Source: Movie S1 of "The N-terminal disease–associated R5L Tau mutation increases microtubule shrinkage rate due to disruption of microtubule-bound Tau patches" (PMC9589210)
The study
The authors rebuild microtubules in vitro from purified bovine brain tubulin and compare normal (wild-type, WT) Tau with Tau carrying R5L, a disease-associated mutation in its N-terminal projection domain. They ask what each does to microtubule dynamics.

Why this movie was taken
It is the representative WT-Tau recording, the reference for a matching R5L-Tau movie. There are no cells. Stabilised GMPCPP seeds (magenta, 5% Alexa 647 tubulin) are held on an antibody-coated coverslip. The solution contains 5 µM tubulin (5% Alexa 488, green), 1 mM GTP and 750 nM WT-Tau, which is unlabelled and so not visible. Green therefore shows microtubule lattice assembled from free tubulin, on either side of the seed. Single panel, TIRF microscopy at 37 °C, after about 10 min of incubation. Imaged at 0.5 frames per second (one frame every 2 s); no printed clock. Scale bar 2 µm. The plus and minus ends are not labelled.

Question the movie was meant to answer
How do the two ends of a microtubule behave over time in the presence of WT-Tau?

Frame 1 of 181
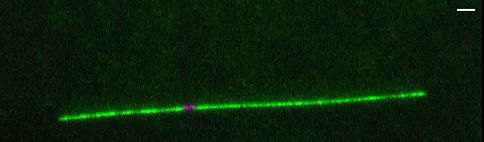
Each half of this microtubule has grown from a GMPCPP seed, whose almost non-hydrolysable nucleotide keeps it from falling apart. At each end, GTP-tubulin dimers add to the protofilaments and hydrolyse their GTP soon after joining the lattice. The GDP lattice behind is strained and is held together by a cap of newer GTP-tubulin, so losing the cap causes catastrophe, and regaining growth is rescue. In other work with purified tubulin, the plus end grows faster and undergoes catastrophe more often than the minus end. Tau binds along the outside of the lattice, bridging neighbouring dimers, and generally promotes growth and limits disassembly. The experiment asks how far unlabelled WT-Tau does this at each end, as a reference for R5L.

After about 10 minutes of incubation, the polymer is already long: tubulin lattice extends roughly 14 µm from one side of the seed, itself only about 1 µm long, and roughly 26 µm from the other. The longer arm probably carries the plus end, although one frame cannot exclude a recent catastrophe having shortened the other arm. Such long extensions at only 5 µM tubulin fit Tau-supported assembly, but without a no-Tau control that remains an inference. Whether either tip is growing, paused or shrinking cannot yet be told.

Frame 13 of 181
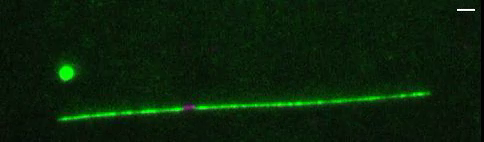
The longer arm is growing: over these 24 s its tip moves about 0.5 µm further from the seed, gradually and without a visible pause or retreat. The seed stays in place, so the polymer is lengthening rather than sliding. That is roughly 1.3 µm/min or, for a typical 13-protofilament lattice, a net gain of some 35 dimers per second. Dimer addition is therefore outpacing loss, and the tip presumably keeps a GTP cap.

The shorter arm gains only 0.1–0.2 µm, close to the limit of what can be measured here, so it is either growing slowly or nearly paused. It is not depolymerising. This asymmetry strengthens the assignment of the longer arm as the plus end, although a temporary pause of the shorter arm could look the same.

Neither end undergoes catastrophe. WT-Tau bound along the lattice may help by slowing dimer loss, but so short a window cannot separate its contribution from ordinary growth.

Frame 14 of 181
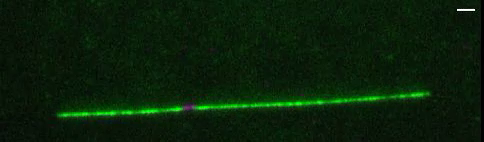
The shorter arm swings sideways rather than assembling or disassembling. In 2 s its tip moves about 0.5 µm across its own axis while the seed stays put, so that arm bends about its anchored base. Until now its outer part rested in nearly the same place, whereas a free microtubule about 14 µm long, with the millimetre-scale stiffness measured elsewhere, should wander by roughly this much all the time. The arm has therefore more likely just slipped off a weak contact with the glass, letting thermal bending move it, although a brief flow could look the same. The longer arm holds its position, perhaps because its own contacts persist.

Neither arm changes length measurably. At the earlier rate the longer arm would add only about 0.04 µm in 2 s, below what can be resolved, so its growth may well continue. The round bright object near the shorter arm is gone, but its identity is unclear and nothing shows it touching the lattice.

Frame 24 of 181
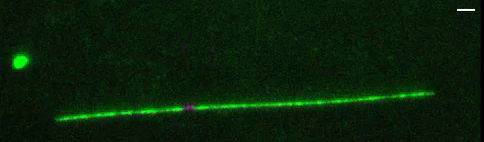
The longer arm keeps growing at an unchanged pace, its tip gaining about 0.4 µm in 20 s (again roughly 1.3 µm/min). Dimer addition therefore still outpaces loss, and the GTP cap is presumably intact. The shorter arm gains another 0.1–0.2 µm. Added to its earlier gain, this makes slow growth, at roughly a third of the longer arm's rate, more likely than a pause. That ratio fits a minus end as seen in other work with purified tubulin, though polarity remains inferred. Neither end undergoes catastrophe, as expected if WT-Tau stabilises the lattice, but the observation is still short.

The shorter arm returns to its original line within about 6 s, rests there, then swings out by the same 0.5 µm once more for a few seconds and returns again, while the seed stays fixed. Going out and back to the same resting line argues against a steady flow and suggests that weak surface contacts hold this arm most of the time, with thermal bending taking over when they let go. The bright body that comes and goes nearby is probably a tubulin aggregate drifting into the thin illuminated layer; it does not contact the microtubule.

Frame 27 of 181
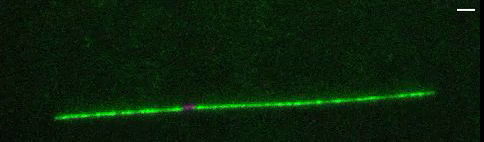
Neither arm changes length measurably in these 6 s, so the polymer remains in the same state. At its earlier rate the longer arm would add only about 0.13 µm, and its tip position is compatible with that or with a brief pause. The shorter arm would gain even less.

Catastrophe is easier to exclude. In other work without stabilisers, purified microtubules commonly shrink at 10 µm/min or more, which would remove at least 1 µm in this time, and neither tip retreats like that. Both ends therefore presumably keep their protective caps, though the interval is too short to show how much WT-Tau contributes.

The shorter arm's tip shifts sideways by roughly 0.2 µm in the last 2 s around a fixed seed, consistent with continued thermal bending. The bright body, probably an aggregate, leaves the illuminated layer within 2 s without affecting the nearby tip.

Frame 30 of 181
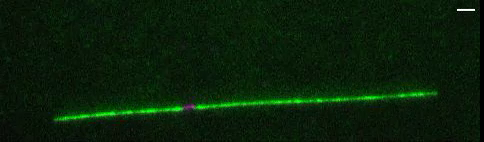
The longer arm is still growing: its tip gains about 0.2–0.3 µm in 6 s without retreating. That is nominally faster than before, but the excess is close to measurement error. Together with the previous, nearly flat 6 s, it is compatible with the earlier average of about 1.3 µm/min, so uneven dimer addition is possible but not established. Bright speckles along this arm keep their distance from the seed, which places the new lattice at the tip. The shorter arm shows no clear length change, and neither end undergoes catastrophe.

The longer arm's middle also bows sideways by about 0.2 µm over the last few seconds while the seed and tip barely move sideways. So small a bow could not account for the tip's gain. This stretch lay almost still for most of the preceding minute, so it has probably come off a weak contact with the glass and bent thermally into a new line, while the parts on either side stay in place.

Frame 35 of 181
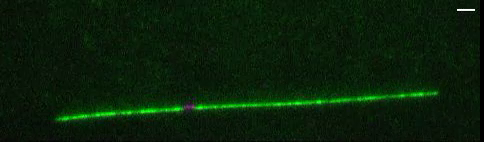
The shorter arm stops growing and slowly loses lattice. Its tip draws back about 0.2–0.25 µm over 8 s, then levels off, while the seed and the speckles nearer to it hold their positions, so the arm is not sliding. This cancels about half of what it has gained since the start, so its growth is not steady as the earlier notes implied. A full catastrophe at 10 µm/min or more would have removed well over 1 µm; dimer loss therefore probably only slightly exceeds addition, perhaps as a ragged tip sheds a few protofilament ends above a surviving cap. WT-Tau could be restraining the loss, but that is a guess. The outermost lattice tilting out of the illuminated layer could also mimic part of this retreat.

The arm also swings sideways by about 0.3 µm and returns within 4 s. That bend is far too shallow to explain the shortening. The longer arm's bowed middle settles back to its former line by the end of these 10 s, as if it regained its contact with the glass. This arm gains only about 0.1 µm, compatible with slower growth or a pause, and shows no catastrophe.

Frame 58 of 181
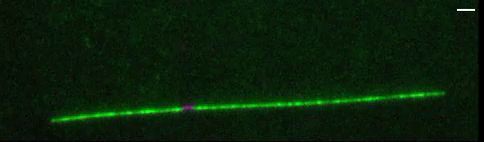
Both arms grow again. The longer arm gains about 0.7 µm in 46 s, but unevenly: it adds only about 0.2 µm in the first 30 s, then roughly 0.5 µm in the last 16 s. Lattice speckles behind the tip stay in place, so dimers are joining at the tip. The early slowing could reflect a ragged or thinned cap that later refilled, but GTP is not visible. This tip also bends sideways by about 0.2–0.3 µm twice, each time returning to the same line, which fits a weak contact that briefly lets go.

The shorter arm regains its lost length and extends further, about 0.45 µm in all, more than half of it in one stretch of about 15 s. Its last half-micrometre stays only about 60% as bright as the lattice behind, so the tip is probably tapered, with some protofilaments running ahead of others; lattice tilted away from the glass could look similar. Over this interval it grows at nearly two-thirds of the longer arm's rate, so the earlier one-third ratio is not constant, and it supports the polarity assignment less. Neither end undergoes catastrophe, consistent with stabilisation by WT-Tau, though only the comparison conditions can show its share.

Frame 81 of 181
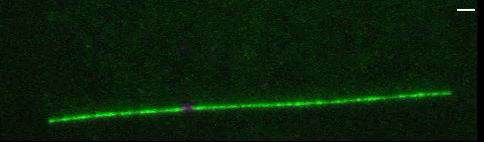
The longer arm grows steadily for about 34 s, its tip gaining roughly 0.7 µm (about 1.2 µm/min, or some 30 dimers per second in a 13-protofilament lattice), then pauses for about 10 s before a last small gain. Speckles behind the tip keep their places relative to the seed, so dimers are joining at the end, probably onto a cap that is replenished about as fast as it hydrolyses.

The shorter arm adds roughly 0.3 µm, mostly in the first 25 s, then stays level for the rest of the interval. As it stalls, its last half-micrometre brightens in place from about 60% of the lattice signal to match it, and the tip becomes sharp. The lagging protofilaments have probably caught up, leaving a blunter, fuller end, although a label-rich patch or lattice settling closer to the glass could look the same. It does not shrink, so a stalled tip does not at once lead to catastrophe.

Over the whole record so far this arm has grown at about a third of the longer arm's rate, so the proposed polarity regains some support. Both ends remain free of catastrophe, as expected if WT-Tau slows dimer loss, though its contribution remains untested here.

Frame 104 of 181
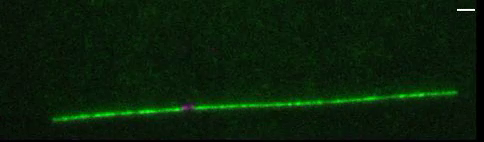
The shorter arm shrinks abruptly, then is rescued. Its tip loses about 0.7 µm, some 1,100 dimers in a 13-protofilament lattice, within the first 6 s (about 7 µm/min), while the seed stays fixed. It then regrows by 0.2–0.3 µm over the next 40 s, at about 0.5 µm/min. This is far faster than the earlier mild retreat, so it is probably a brief catastrophe. The stretch lost is the bright, blunt end that formed during the preceding stall, and the end left behind is dim and tapered again. The cap may have run down while addition was stalled, making that stall look less harmless than the last note implied. Tau-bound lattice or leftover GTP-tubulin could have halted the loss, but neither is visible. A tip simply tilted out of the illuminated layer is less likely, since the length returns gradually rather than in a step.

The longer arm keeps growing, gaining about 0.65 µm, of which roughly two-thirds comes in the first 22 s, so the two ends behave independently. Its faster growth still suggests a plus end, though loss confined to the other end leaves polarity uncertain.

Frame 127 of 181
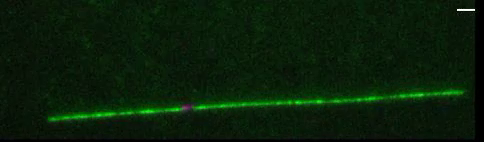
The shorter arm continues assembling, which supports reading its earlier loss as a brief catastrophe followed by rescue. Its tip advances about 0.5 µm in 46 s (roughly 0.5–0.6 µm/min) while the seed stays put, completing the replacement of the lost lattice. Such gradual return is expected of dimer addition rather than of a tilted tip coming back into view. The rescued tip has presumably rebuilt a GTP cap, and WT-Tau may have helped by holding the lattice beneath it.

The longer arm grows at about 1.4 µm/min for 38 s, gaining nearly 1 µm, then slips back steadily by about 0.2 µm over the last 8 s. Speckles behind this tip hold their places, so dimers are being lost at the end itself, slowly enough that part of the cap may survive. While both grow, this arm remains more than twice as fast as the other, which still suggests a plus end.

About 4 s before the end of this interval a clumped bright body, probably a tubulin aggregate, touches the longer arm about 5 µm from the seed. One frame later it is gone and the middle of the arm lies bowed about 0.15 µm to the opposite side, so the aggregate may have pushed it off a surface contact. The slip-back begins slightly before this and some 26 µm away, so the contact is unlikely to have started it.

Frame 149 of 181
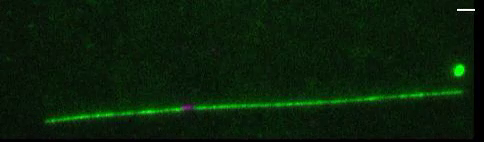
The longer arm now undergoes a brief catastrophe and rescue of its own. Its tip loses about 0.9 µm, some 1,500 dimers in a 13-protofilament lattice, within the first 4 s (about 14 µm/min), then regrows almost evenly at about 1.1 µm/min, ending just short of where it began. Speckles behind the tip stay put, so the loss is true disassembly at the end. The slow slip-back noted earlier was probably the cap already failing.

Rescue comes after only about a micrometre is lost from an arm about 30 µm long. Tau bridging the lattice dimers, or surviving GTP-tubulin, may stop the peeling, though neither is visible. While it shrank the lattice peeled as fast as commonly seen without stabilisers, so in this event any help from WT-Tau lies in stopping the loss rather than in slowing it.

The shorter arm gains about 0.35 µm without a measurable retreat, so the ends switch independently. Since both ends have now shrunk briefly, the longer arm's faster regrowth remains the better hint that it carries the plus end. Its middle stays bowed for most of this interval, about 40 s in all, then returns to its former line, without any visible effect on growth at the tip. No bright body is seen near this tip until well after rescue, so an aggregate is unlikely to have caused it.

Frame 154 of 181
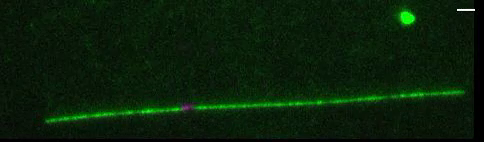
The rescued longer arm probably keeps assembling. Its tip gains about 0.15 µm in 10 s while the seed and the speckles along the lattice hold their places. The gain is near the measurement limit but matches the roughly 1.1 µm/min seen since rescue, so dimer addition still outpaces loss and the new tip has presumably rebuilt a working GTP cap. A second catastrophe at the earlier rate of about 14 µm/min would have removed over 2 µm, and no such loss occurs.

The shorter arm makes no resolvable progress: its tip is level or draws back by up to 0.1 µm, which could be a brief pause or slight fraying. Its earlier stall preceded a catastrophe, but this one is too short to predict another.

The bright body vanishes within 2 s and one reappears about 8 µm away, possibly a different aggregate. The longer arm's tip carries on without it nearby, so it is probably a bystander. WT-Tau's share in holding either end remains untested here.

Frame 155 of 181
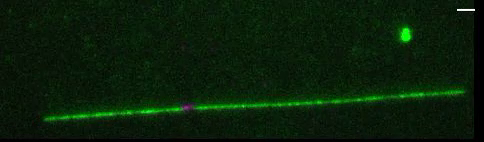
Neither end shows clear assembly or disassembly in these 2 s. The longer arm's tip holds its position, and at about 1 µm/min it would add only 0.03 µm, so growth may continue unresolved. A catastrophe at this arm's earlier rate of about 14 µm/min would remove nearly 0.5 µm, which is excluded; a slow slip-back like the one before that event is not.

The shorter arm straightens around its fixed seed, its tip swinging sideways by about 0.2 µm, again probably by thermal bending. That tip also appears about 0.15 µm farther out. Taken as growth, this would mean 4–5 µm/min, far above its earlier rates, so dim outer lattice has more likely tilted back into the illuminated layer. The slight retreat suggested in the last note may therefore have been tilt rather than fraying.

The bright body moves nearly 2 µm and looks elongated, as a freely diffusing, tumbling aggregate might. It stays over 6 µm from the lattice, supporting its role as a bystander.

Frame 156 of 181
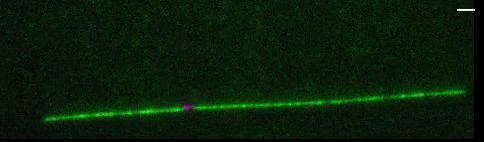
The microtubule stays in the same state: neither end measurably gains or loses lattice in these 2 s. The longer arm's tip stays within about 0.1 µm of its last position, compatible with continued assembly at about 1 µm/min, which would add only 0.03 µm. Neither tip shows an abrupt retreat: at the rate of the longer arm's earlier catastrophe it would have lost nearly 0.5 µm, although a slow slip-back just starting could still be missed. The shorter arm's tip is level or perhaps 0.1 µm nearer the seed, too little to separate dimer loss from slight tilting of its outer lattice.

The bright body leaves the illuminated layer within one frame, and the lattice nearest it is unaltered. That fits a freely diffusing aggregate, probably of tubulin, rather than material feeding or capping an end. So brief an interval says nothing new about how WT-Tau acts.

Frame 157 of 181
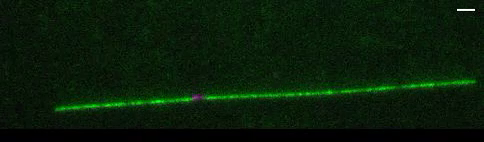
The microtubule neither assembles nor disassembles measurably in these 2 s, and it does not slide across the glass. The seed and both tips appear to jump together by about 1.6 µm, but the edge of the recorded field jumps with them, so this is a stage or image-alignment shift rather than motor-like transport or detachment.

Measured from the seed, both arms keep their lengths to within about 0.1 µm, and neither shows a new bend. The longer arm could still be adding dimers at about 1 µm/min, too little to resolve here, and neither cap shows an abrupt failure.

The jump suggests the frames were aligned to one another, so the seed's steady position in earlier notes is weaker evidence of anchoring than I implied. Growth and shrinkage judged by distance from the seed or lattice speckles are unaffected. Nothing new is learned about WT-Tau.

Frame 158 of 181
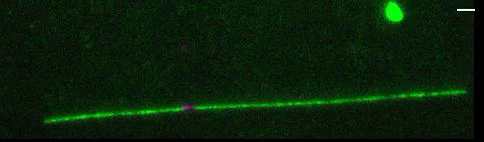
The microtubule again neither assembles nor disassembles clearly in these 2 s. The seed and both tips move together by about 1.5 µm, and the recorded field's edge moves with them. This is therefore another alignment or stage shift, not transport of the polymer.

Measured from the seed, the longer arm keeps its length to within 0.1 µm. That is compatible with continued dimer addition at about 1 µm/min, and its cap shows no abrupt failure. The shorter arm's outer end bends sideways by about 0.2 µm, probably thermally. Its tip also lies perhaps 0.1–0.2 µm farther from the seed, but such an apparent gain in one frame is more likely tip tilt or measurement error than growth.

A large bright body, probably a tubulin aggregate, enters the illuminated layer roughly 9 µm from the lattice. At that distance it cannot be acting on either end by contact. WT-Tau's contribution remains untested here.

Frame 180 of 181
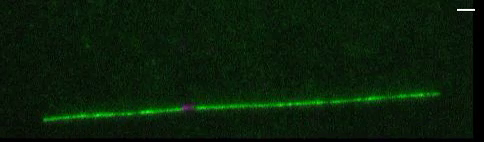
The longer arm undergoes its first sustained catastrophe. Its tip first gains about 0.3 µm, slowing to a near standstill after the first 6 s or so, then from about 18–20 s into this interval shrinks at roughly 7–9 µm/min until this frame without rescue. It loses about 3.2 µm from its peak, some 5,000 dimers in a 13-protofilament lattice, or roughly three minutes of growth. The seed and the opposite tip hold their places, so lattice is being lost at the end rather than sliding or tilting away.

The GTP cap has presumably failed, letting strained GDP protofilaments peel outward. Earlier notes leaned too far toward Tau halting loss within a micrometre: WT-Tau does not guarantee quick rescue. The peeling is slower than in this arm's earlier brief loss of about 14 µm/min; Tau on the lattice might slow it, but one event of each kind cannot show that.

The shorter arm draws back by about 0.2 µm and regains it by the end, so the ends remain independent. Faster growth followed by deeper catastrophe strengthens the longer arm's case as the plus end. The large aggregate left before shrinkage began, so it is an unlikely trigger.

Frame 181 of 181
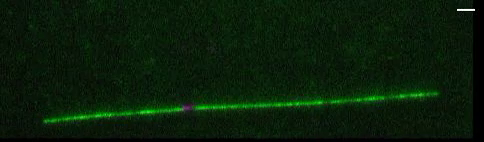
The longer arm is probably still depolymerising as the record ends. Its tip lies another 0.1–0.2 µm closer to the seed after 2 s, while the seed and the lattice speckles hold their places. At 7–9 µm/min it should lose about 0.25–0.3 µm, so peeling may be slowing, but one interval this near the measurement limit cannot show rescue.

The shorter arm keeps its length. Its outer part swings sideways by about 0.2 µm around the seed, probably another thermal bend, so the failed cap at one end still leaves the other unaffected.

Over six minutes, both arms finish roughly 1–2 µm longer than they began. With WT-Tau present, both ends grow slowly with pauses and brief, shallow losses, and only the presumed plus end undergoes a deep catastrophe. WT-Tau therefore permits dynamic instability at both ends; how much it restrains it requires the no-Tau and R5L comparisons and more microtubules.

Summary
GTP-tubulin adds to both ends of a lattice nucleated by the GMPCPP seed. Hydrolysis leaves a strained GDP lattice that is protected by a terminal cap, and unlabelled WT-Tau is expected to bridge and steady its dimers. At 0 s the arms measure about 14 and 26 µm. The longer arm grows unevenly at about 1 µm/min, reaching roughly 29.5 µm by 206 s. The shorter arm grows more slowly, with pauses and a mild retreat near 60 s. It loses about 0.7 µm between 160 and 166 s (about 7 µm/min), then stops shrinking and regrows. The longer arm slips back slowly from about 244 s, loses about 0.9 µm between 252 and 256 s (about 14 µm/min) and is likewise rescued. It peaks near 330 s, then from about 334 s depolymerises at 7–9 µm/min, losing over 3 µm with no clear rescue by 360 s. The shorter arm is largely unaffected. The longer arm finishes about 1.4 µm, and the shorter about 1.6 µm, longer than it began. Cap loss and Tau's action are inferred, since neither is visible.

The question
The movie answers this partly. Both ends are dynamic with WT-Tau present and switch independently. The longer arm, probably the plus end, grows faster (frames 1, 30 and 104), has one brief loss and rescue (frames 127–149), and ends in a deep catastrophe (frames 158–181). The shorter arm, probably the minus end, averages about 0.3 µm/min net, with pauses (frames 58–81) and one shallow loss with rescue (frames 81–104) and continued regrowth (frames 104–127). The behaviour of each end is clear. Polarity is unlabelled, though, and one microtubule gives too few events for frequencies. The single microtubule in the matching R5L movie grows similarly (longer arm about 1.2 µm/min) and also shows a rescued loss of about 1.5 µm, so one example of each cannot reveal a difference; without a no-Tau control, Tau's effect cannot be measured.

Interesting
First, growth may have slowed before recording. Reaching 14 and 26 µm in about 10 min needs roughly 1.4 and 2.6 µm/min, well above the average rates seen here. Tubulin depletion, changing Tau occupancy or end-to-end annealing could explain this. Confidence is moderate, as the incubation time is approximate. Recording from mixing, with tubulin replenished by flow, would test it.

Second, both ends recover after losing about 1 µm or less, yet one later loses over 3 µm, more slowly than in its brief loss. Patchy Tau or remnant GTP-tubulin might set where peeling stops. The contrast is clear, but the cause is a guess. Fluorescent Tau and a GTP-lattice probe could show whether rescues coincide with either.

Third, a stall, slowing or slip-back precedes each abrupt loss, possibly as the cap runs down. Before the shorter arm's loss its dim, tapered end also becomes bright and blunt, and that stretch is what it then loses. Confidence is low: there are only three events, other stalls passed harmlessly, and label density or height above the glass could alter brightness. Faster imaging of many tips with an EB protein as a cap marker, kept dilute to limit its own effects, would test it.

